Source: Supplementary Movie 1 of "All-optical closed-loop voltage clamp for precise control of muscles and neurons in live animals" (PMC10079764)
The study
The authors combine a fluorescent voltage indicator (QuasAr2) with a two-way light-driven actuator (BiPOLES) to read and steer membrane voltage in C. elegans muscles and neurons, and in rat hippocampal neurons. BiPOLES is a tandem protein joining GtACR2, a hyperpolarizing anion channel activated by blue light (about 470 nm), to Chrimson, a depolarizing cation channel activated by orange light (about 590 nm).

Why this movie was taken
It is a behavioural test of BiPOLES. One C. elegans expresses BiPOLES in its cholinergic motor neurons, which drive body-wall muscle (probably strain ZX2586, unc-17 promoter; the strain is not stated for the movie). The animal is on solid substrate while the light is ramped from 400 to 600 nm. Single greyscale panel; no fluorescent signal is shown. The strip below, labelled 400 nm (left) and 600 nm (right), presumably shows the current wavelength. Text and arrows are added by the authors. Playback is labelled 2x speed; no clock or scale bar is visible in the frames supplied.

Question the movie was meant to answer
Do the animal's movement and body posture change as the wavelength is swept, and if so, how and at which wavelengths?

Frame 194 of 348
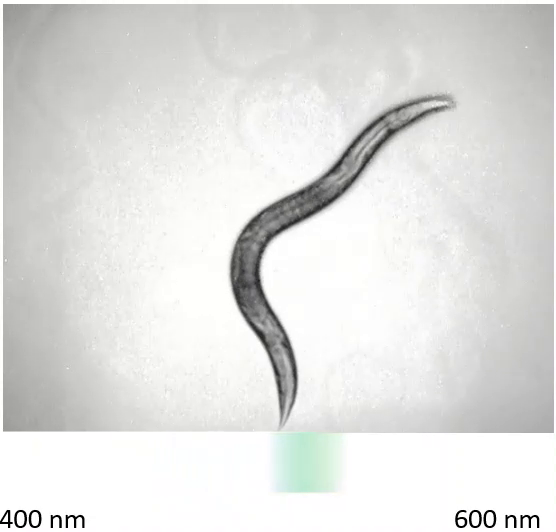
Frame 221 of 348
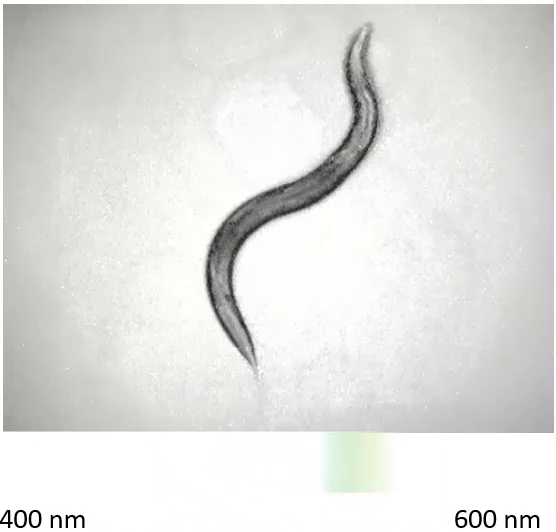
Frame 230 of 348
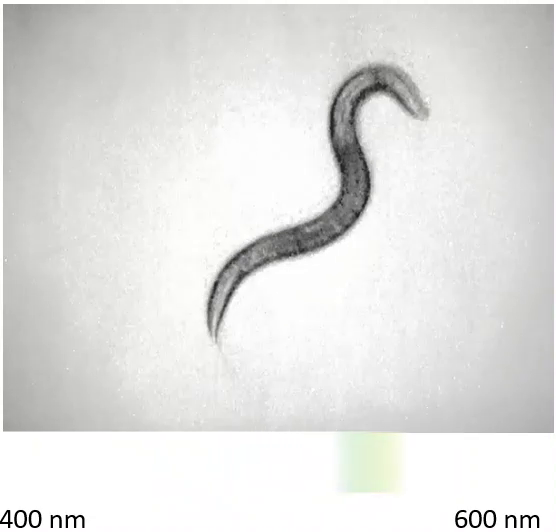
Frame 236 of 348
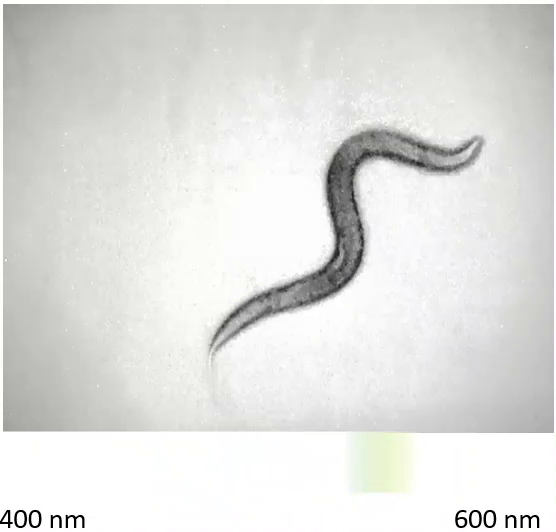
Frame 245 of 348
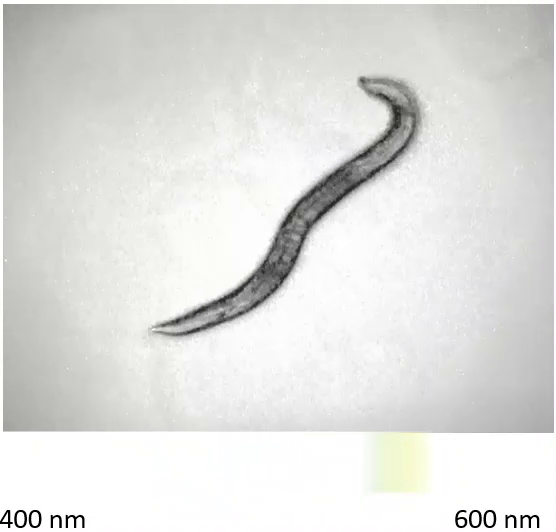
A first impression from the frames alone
Whole-body shortening begins while the crawling wave still runs, so muscle tone and rhythm separate. Seen: by about 535 nm (frame 230) the worm is shorter and thicker than at the start, yet bends still pass tailward until about 570 nm and the head still reverses at about 590 nm. Established: cholinergic motor neurons excite muscle on one side and also drive GABA neurons that relax the other side. Inference: light may add a shared offset to both sides while cross-inhibition and proprioception keep the alternating part. Simple co-contraction would predict that crawling fails as soon as the body shortens. If real, the overlap measures how much common drive the locomotor circuit tolerates.

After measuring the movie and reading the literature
Worm shortens gradually while still crawling
In one worm swept from blue to orange light, the body shortens by roughly 4% and then 7 to 9% while bending waves still pass its middle, and crawling nearly stops only once most of the shortening is complete, as a gradually rising drive to its muscles would produce.

This is one worm in one light ramp. The tests that would show cause cannot be run here: held wavelengths, a retinal-free worm on this ramp, muscle calcium and GABA mutants. The other two movies contain no crawling animal.

The reader said that the worm becomes shorter and thicker before it stops crawling, so tone and rhythm separate. Shortening during crawling is real. The thickening is not established, and separation is only weakly supported.

The worm measured about 434 px before light, from just two pictures, and about 454 px in blue. It began shortening near 500 nm and passed its dark length at 522-526 nm. Five mask settings put it at 0.954-0.962 of dark length at 534 nm, 0.923-0.928 at 560 nm and 0.886-0.896 at the end. Late frames are softer. Blurring early frames to match costs only 1.3-1.4% of length, but adds about 2 px of width, most of the 2-3 px gain observed. A perimeter estimate did not show frame 230 as shorter than dark, but was clearly biased. Length is also noisy and partly follows bending (r = -0.51 after 548 nm).

Five waves could be followed, all head to tail. The first reached the tail region. Of the next four, three passed mid-body under all six detection settings and the last under three; none reached 92% of the body. Head reversals continued to 594 nm. Speed did not fall steadily. The region at 70-80% of the body lost bending range before mid-body did, but the 80-90% region did not, so a clean tail-first order is not shown. Where the background could be registered, net crawling was clear at 558-566 nm, with the worm at 0.91-0.94 of dark length, and nearly absent from 582 nm.

I infer graded drive: moderate excitation adds tone and leaves room for rhythm; strong excitation removes it. Cross-inhibition, uneven opsin drive and elapsed time remain untested alternatives. GABA transmission is not needed for slow alternation.

The paper plots the shortening in eight animals with a transition phase and describes this movie as normal movement followed by contraction and paralysis. It does not state the overlap. Figures 1 and 4 do not show the crawling test. The nearest paper opened reports shortening with a preserved wave when one motor-neuron subclass is excited, and near arrest when all are; another gives the BiPOLES length spectrum with a retinal control. What is left is the overlap in a graded sweep, in a single worm: a modest new case of a known kind.

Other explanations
1. Cross-inhibition and proprioception actively preserve alternation under a common offset (about 15%). FOR: known wiring; waves pass mid-body at 4-9% shortening. AGAINST: no GABA mutant or calcium here; GABA transmission is not required for alternation in slow undulation (PMC7986531). Compatible with the graded-drive account, so the movie cannot separate them.

2. Regional differences in opsin drive or muscle locking (about 12%, can add to the main account). FOR: 0 of 4 later waves reach 92%; the 70-80% region loses about half its bending range before mid-body does (9.3 to 5.0 v 13.4 to 15.3). AGAINST: the 80-90% region barely changes at first (8.8 to 7.9), so the order is not clean; expression is not visible.

3. Artefact explains the shortening (about 3%). FOR: late frames are softer; the perimeter estimate did not show the early shortening; most of the width gain can be blur. AGAINST: matched blur removes only 1.3-1.4% of length; five mask settings agree; projected area does not grow as blur alone would make it; the paper's curve agrees.

4. Time in light, recovery from silencing, or escape (about 5%). FOR: a single rising ramp, no retinal-free worm. AGAINST: retinal-free animals show no length effect in PMC8313717, in a different experiment.

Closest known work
Nearest: PMC6173582 (eLife 2018; passages opened). SAME: depolarising motor neurons with ChR2 or Chrimson shortens crawling worms while the wave propagates (AS subclass), with length, speed and kymographs; all-cholinergic activation contracts more and nearly stops locomotion. DIFFERS: step light, mostly one subclass. LEFT AS NEW: only the overlap during a graded sweep of all cholinergic neurons, in one worm.

PMC8313717 (BiPOLES 2021; passages opened). SAME: BiPOLES in cholinergic neurons, length against wavelength, retinal control. DIFFERS: no crawling-wave analysis in the passages read.

PMC7986531 (2021; passages opened). SAME: dorsoventral coactivation shortens worms, role of GABA. DIFFERS: touch-evoked.

PMC2787625, PMC7326331 (search results only): acr-2 gain-of-function worms move uncoordinatedly and shrink episodically.

PMC9315411 (search result only): body-length software.

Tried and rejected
First mask picked the dark corner; replaced and checked by overlay. Frames 8-56 dropped because captions or the arrow join the mask, so there is no clean dark crawl. Perimeter length dropped as biased, although it disagreed on frame 230. Thickening was first read as real; a matched-blur control showed most of it could be defocus, so it is withdrawn. 'Tail stops first' weakened: bending range at 80-90% does not drop early. 'Floor near 572 nm' withdrawn because length rebounds. Steady wave slowing withdrawn. Speeds during stage moves discarded because two registrations disagreed. No backward wave was found among five.

